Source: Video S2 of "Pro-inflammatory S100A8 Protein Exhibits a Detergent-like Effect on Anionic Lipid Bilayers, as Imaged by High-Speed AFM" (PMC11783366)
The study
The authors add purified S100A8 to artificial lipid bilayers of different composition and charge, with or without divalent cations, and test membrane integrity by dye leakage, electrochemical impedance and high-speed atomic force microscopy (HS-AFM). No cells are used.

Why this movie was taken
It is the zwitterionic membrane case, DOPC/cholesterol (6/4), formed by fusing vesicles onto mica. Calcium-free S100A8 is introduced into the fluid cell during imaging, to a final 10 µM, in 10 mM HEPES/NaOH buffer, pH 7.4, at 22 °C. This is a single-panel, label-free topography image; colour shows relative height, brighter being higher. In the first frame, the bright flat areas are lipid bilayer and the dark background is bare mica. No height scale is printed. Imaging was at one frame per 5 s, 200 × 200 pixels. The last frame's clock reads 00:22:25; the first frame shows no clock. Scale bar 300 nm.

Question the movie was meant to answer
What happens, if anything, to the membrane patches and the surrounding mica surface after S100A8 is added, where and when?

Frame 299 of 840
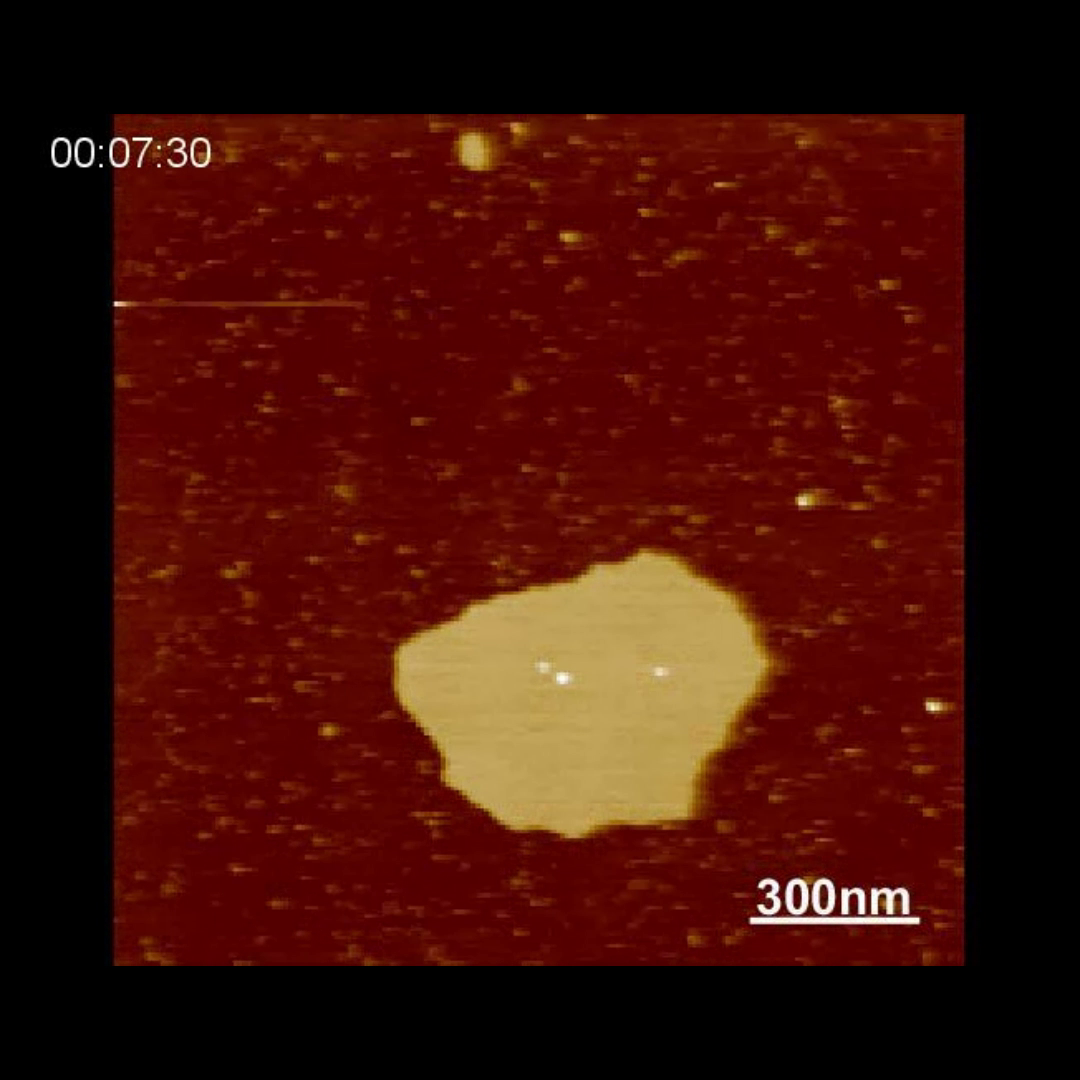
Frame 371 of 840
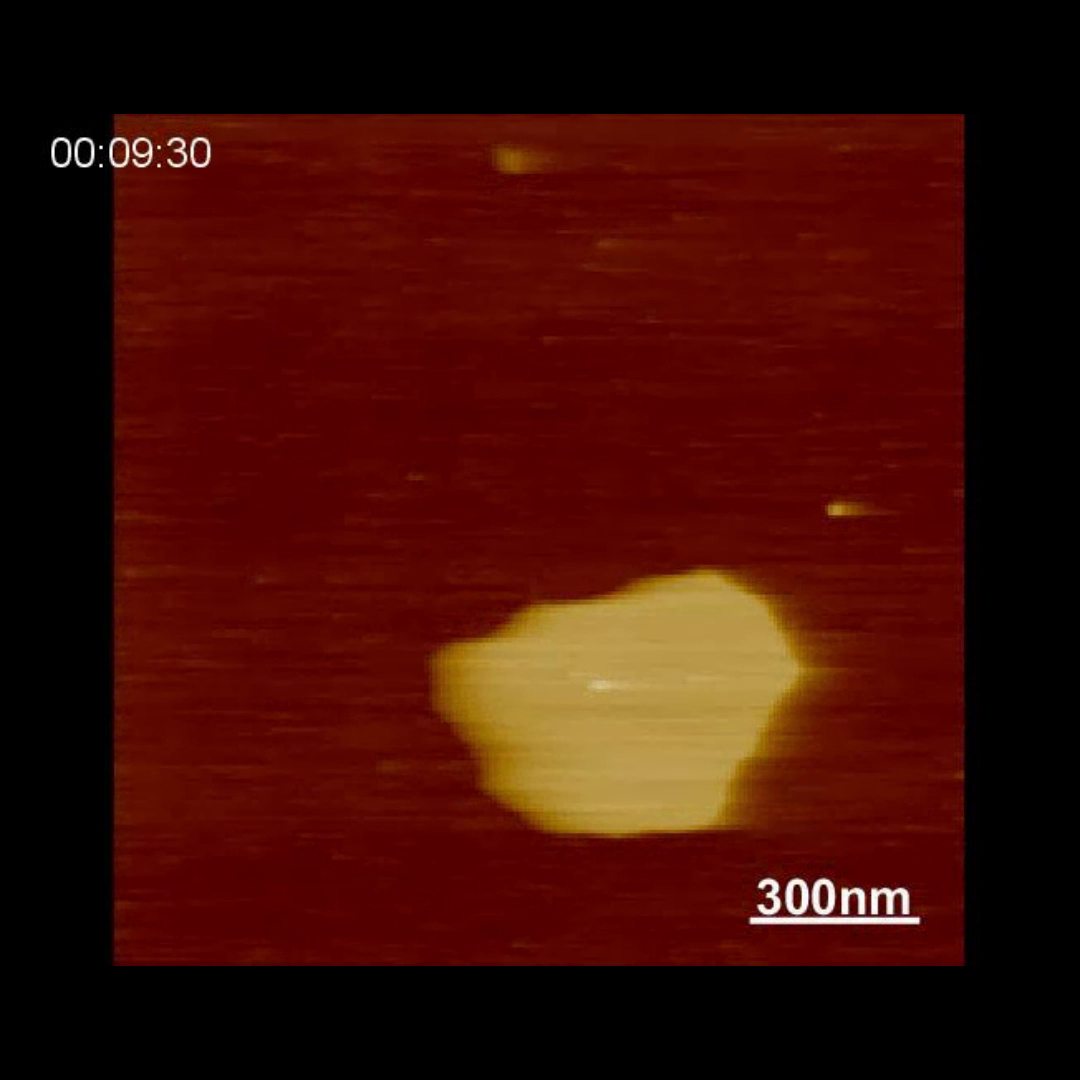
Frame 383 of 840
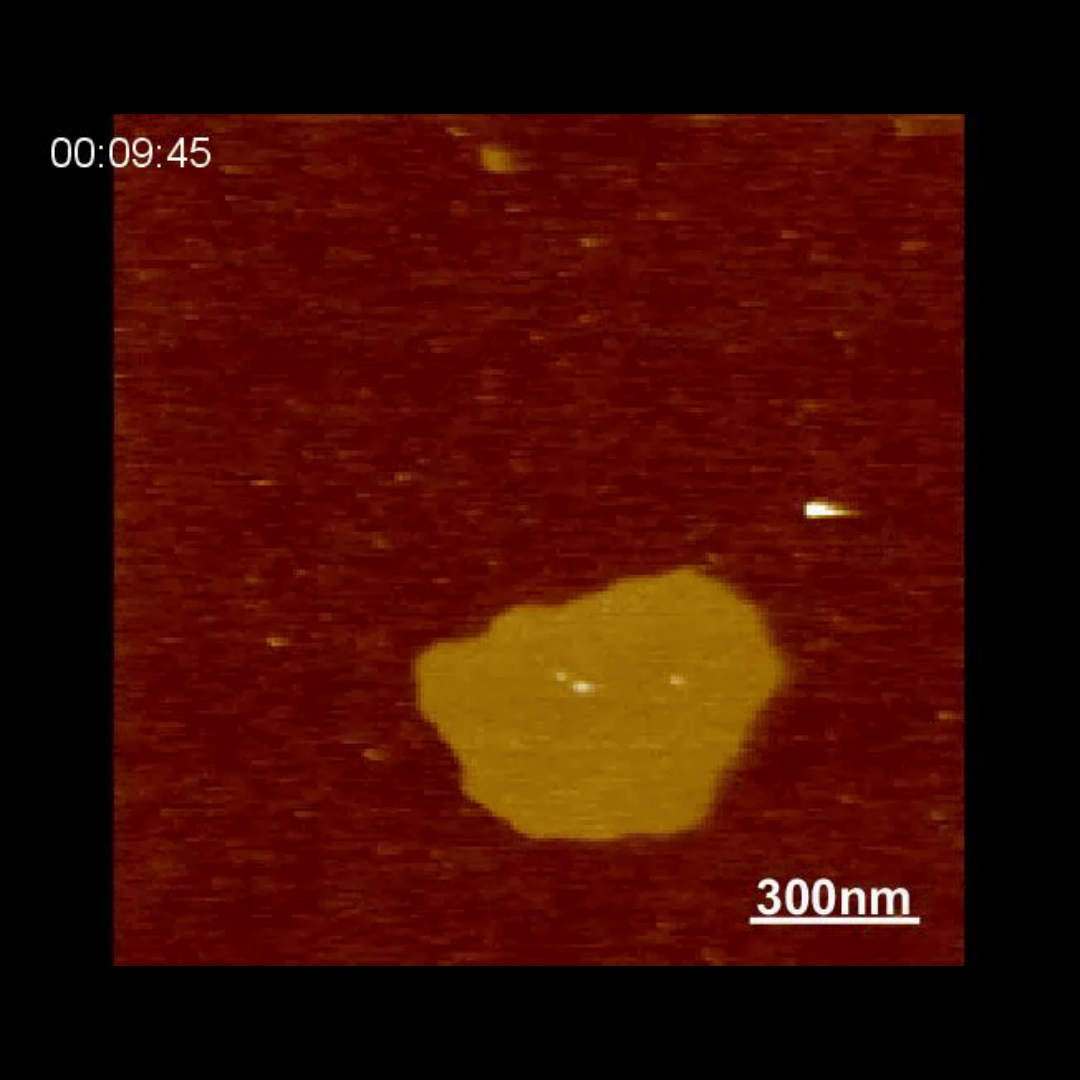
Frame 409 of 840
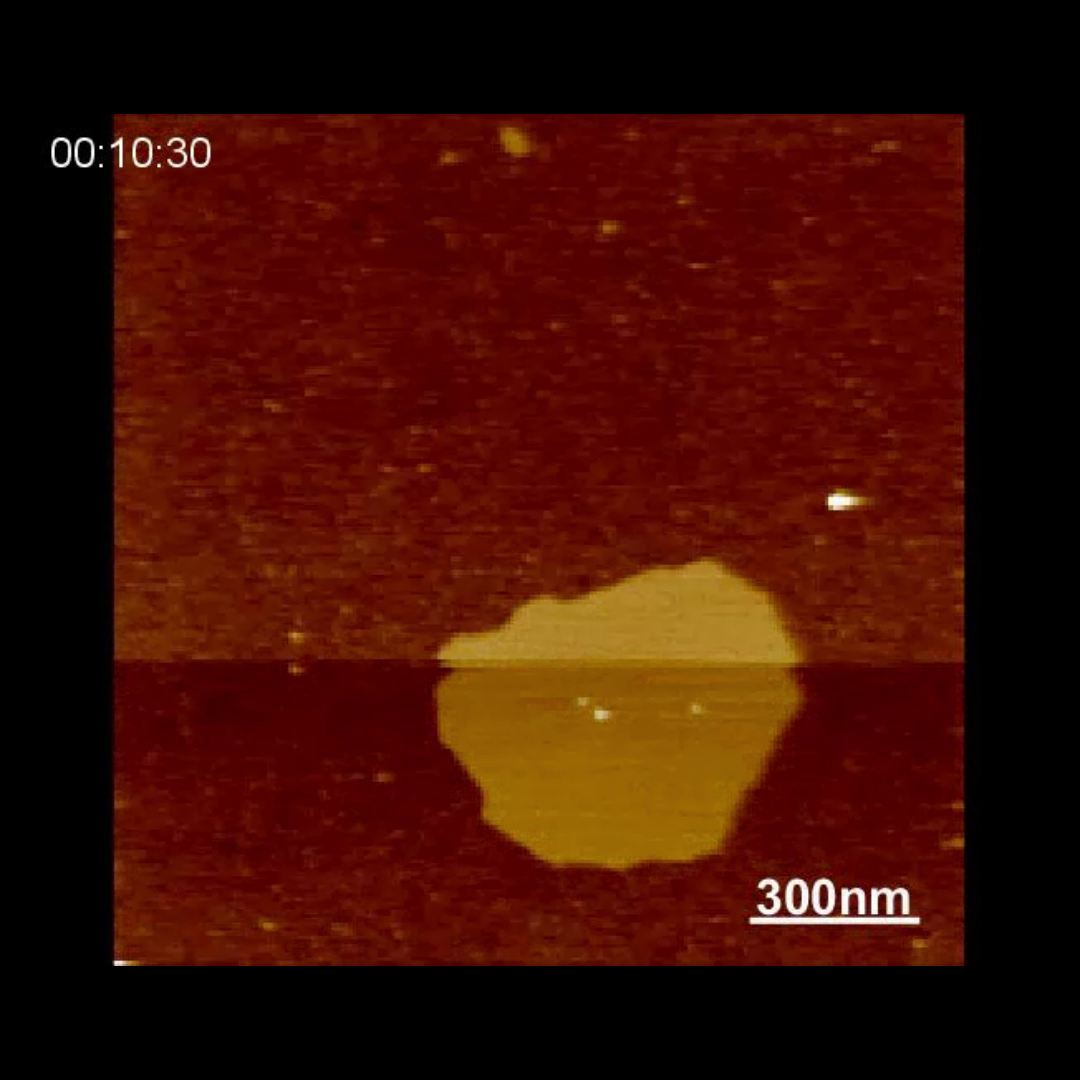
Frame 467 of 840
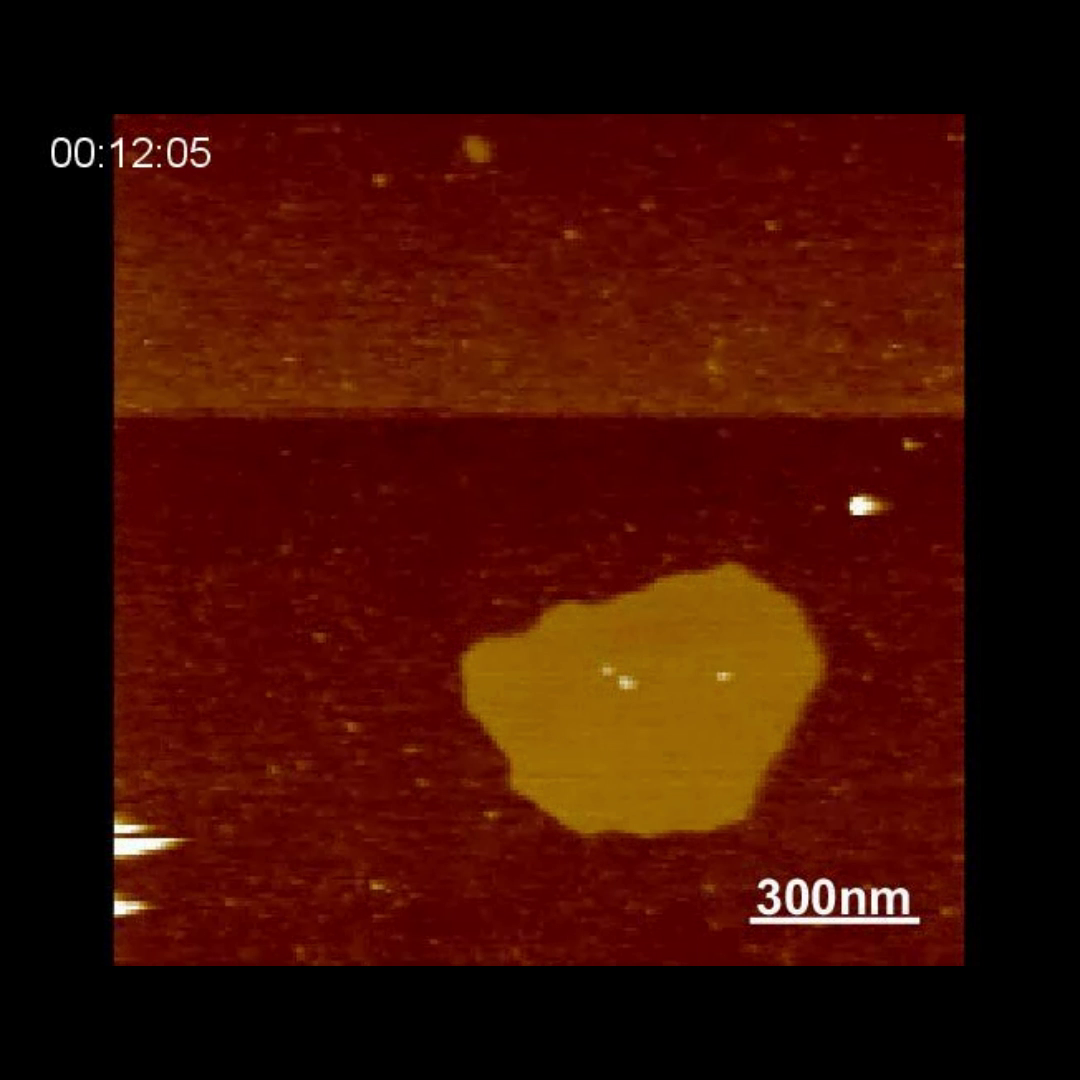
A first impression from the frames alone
Adsorption looks staged and delayed: sparse specks, then low grain, a long quiet stretch, then a fast rise within little more than a minute. Seen: discrete specks multiply from about 4:50 to 7:30 and merge into fine grain by about 8:50. The grain texture then changes little until about 16:00, while the bilayer step declines slowly. Coarser, brighter grain and loss of the step follow between 16:25 and 17:45. Inference: micromolar protein in a well-mixed cell should reach the surface much faster than this, so transport alone is an unlikely limit unless mixing is very slow. The late acceleration suggests a second process, such as rearrangement of a first layer, cooperative multilayer growth, or surface-nucleated self-assembly of calcium-free S100A8. A sudden tip change at 16:25–17:45 is the main alternative.

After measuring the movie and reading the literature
Late, accelerating protein carpet on bare mica
After S100A8 is added, the bare mica beside one membrane patch rises slowly for minutes and then about four times faster for roughly two minutes; a late speed-up also appears in the paper's two other long movies, but none has a protein-free control, and slow mixing and microscope retuning can explain much of the timing.

The question was whether S100A8 coats bare mica in stages, with a long pause and then a fast second phase. What cannot be tested here comes first: there is no protein-free movie, concentration series, rinse or set-point log, so the cause stays open.

I measured the patch's height above mica on the same scan lines in every sampled scan. In this one movie, specks on mica multiply between 4:50 and 7:30 and blur into fine grain, although some were there before injection. The late burst is there too. From 16.2 to 17.9 minutes the step falls four times faster than between 12.5 and 15.4 minutes, then reverses sign and slows. The low tail of mica heights rises with it, the fall is spread over about two minutes, and three dots on the bilayer show no height jump at onset. A sudden tip change is a poor explanation.

The 'quiet stretch' does not hold as described. Texture was quiet, height was not: the step shrank in a straight line. Both its ends fall on instrument events. At 9:30 the field moved and the baseline was lost; the step came back 1-2 nm lower with fewer specks. At 15:25 the image sharpened and the step rose about 0.7 nm, so apparent layer height depends on tuning. The burst began under a minute later.

A late speed-up appears in all three movies longer than ten minutes, by step height in two and by grain only in the third. S4 goes from -6.7 to -20.5 units per minute, with its own jump at a field move; S1's pit grain roughens about four times faster in its last minute or so, matching the authors' drop from 2.0 nm to about zero in 20 s. S3 is too short.

Slow mixing predicts a lag and an upswing, and the authors say local concentration is uncontrolled. Against it as the whole story, the patch begins shrinking about 20 s before the clock's zero, minutes before the carpet. Second-layer growth remains possible because the burst starts near one dimer height, but that number includes two instrument jumps and S4 does not match it.

The paper gives coverage times and five profiles but leaves the accelerating interval unsampled (Figs 4, 6, S5). The nearest published case I opened is cytochrome c by HS-AFM: about 340 s of nothing, sparse molecules, a one-minute burst, saturation. I judge this a probably real but ordinary sigmoidal adsorption curve, with stage boundaries partly made by the microscope.

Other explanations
1. Cooperative or second-layer growth (about 25%). For: the burst starts after an apparent lift of about 3.5 nm, near the 3.7 nm anhydrous dimer; final lift about 9 nm; membrane effects precede the carpet. Against: that lift includes two instrument jumps; in S4 the fast phase starts at a smaller lift (roughly 1.6-2 nm, scaled to 4.4 nm); no concentration series; only one movie reaches full reversal.

2. Imaging force or tuning decides what is seen (about 25% as main cause of the acceleration; near certain contributor to stage boundaries). For: step drops at field moves in S2 (9:30) and S4 (9:45), 2 of 2; step up about 0.7 nm at the 15:25 retune; in S1 pit grain vanishes at 12:35 during poor tracking and returns at 12:45; streaks on the bilayer grow during the S2 burst. Against: the fast fall is spread over about 2 min with no visible event in it, and bilayer-dot heights do not step.

3. Sudden tip change at 16:25-17:45 (about 5%). Against: no single-scan jump.

4. Colour-scale artefact (under 3%). Same-line measurement, frame 409 and published profiles agree.

5. Solution aggregation of apo-S100A8 (about 3%). Its two-phase kinetics were followed over tens of hours at 37 C (PMC11066842); the source finds stability for 4 h at room temperature.

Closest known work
Nearest: PMC4324961 (opened), HS-AFM of cytochrome c (7.1 uM) on a modified gold electrode: nothing until about 340 s, sparse transient molecules 340-430 s, rapid adsorption 430-490 s, saturation after 500 s; delay ascribed to diffusion, sigmoid to cooperativity. Same: delay, sparse stage, burst, saturation. Different: protein, surface, monolayer only. What is left as new: the same kind of curve for S100A8 on mica, growing past a bilayer's height.
PMC11783366 (source, opened): coverage endpoints and five profiles.
PMC11066842 (opened): apo-S100A8 spherical aggregates (mean 4.7 nm), two-phase kinetics in solution over up to 65 h at 37 C; not adsorption on bare mica.
PMC9364323 (vimentin on mica): search listing only, not opened.

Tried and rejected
Mobile-then-jammed protein: frame-to-frame correlation of mica grain was 0.30-0.51 (null 0.02-0.07) with no step up at onset; if anything it fell to about 0.3 during and after the burst, against jamming. The bilayer control in that test failed before 14 min (crop bug) and was not used.
Front from the patch edge in S2: left, middle and right mica fall together within a few units, so none. S1's pit does fill from left/top first (relative depth left 0.41, right 0.70 at 745 s), but tracking error along the scan can do this.
Bright particle on mica as height reference: saturated.
Automatic S1 step series: too noisy (auto contrast, dark clipping); grain SD used instead, and grain can itself depend on tuning.
Patch area after about 17 min: unreliable near zero contrast.
Dimer-height match as evidence for layering: weakened by the two instrument events and by S4.

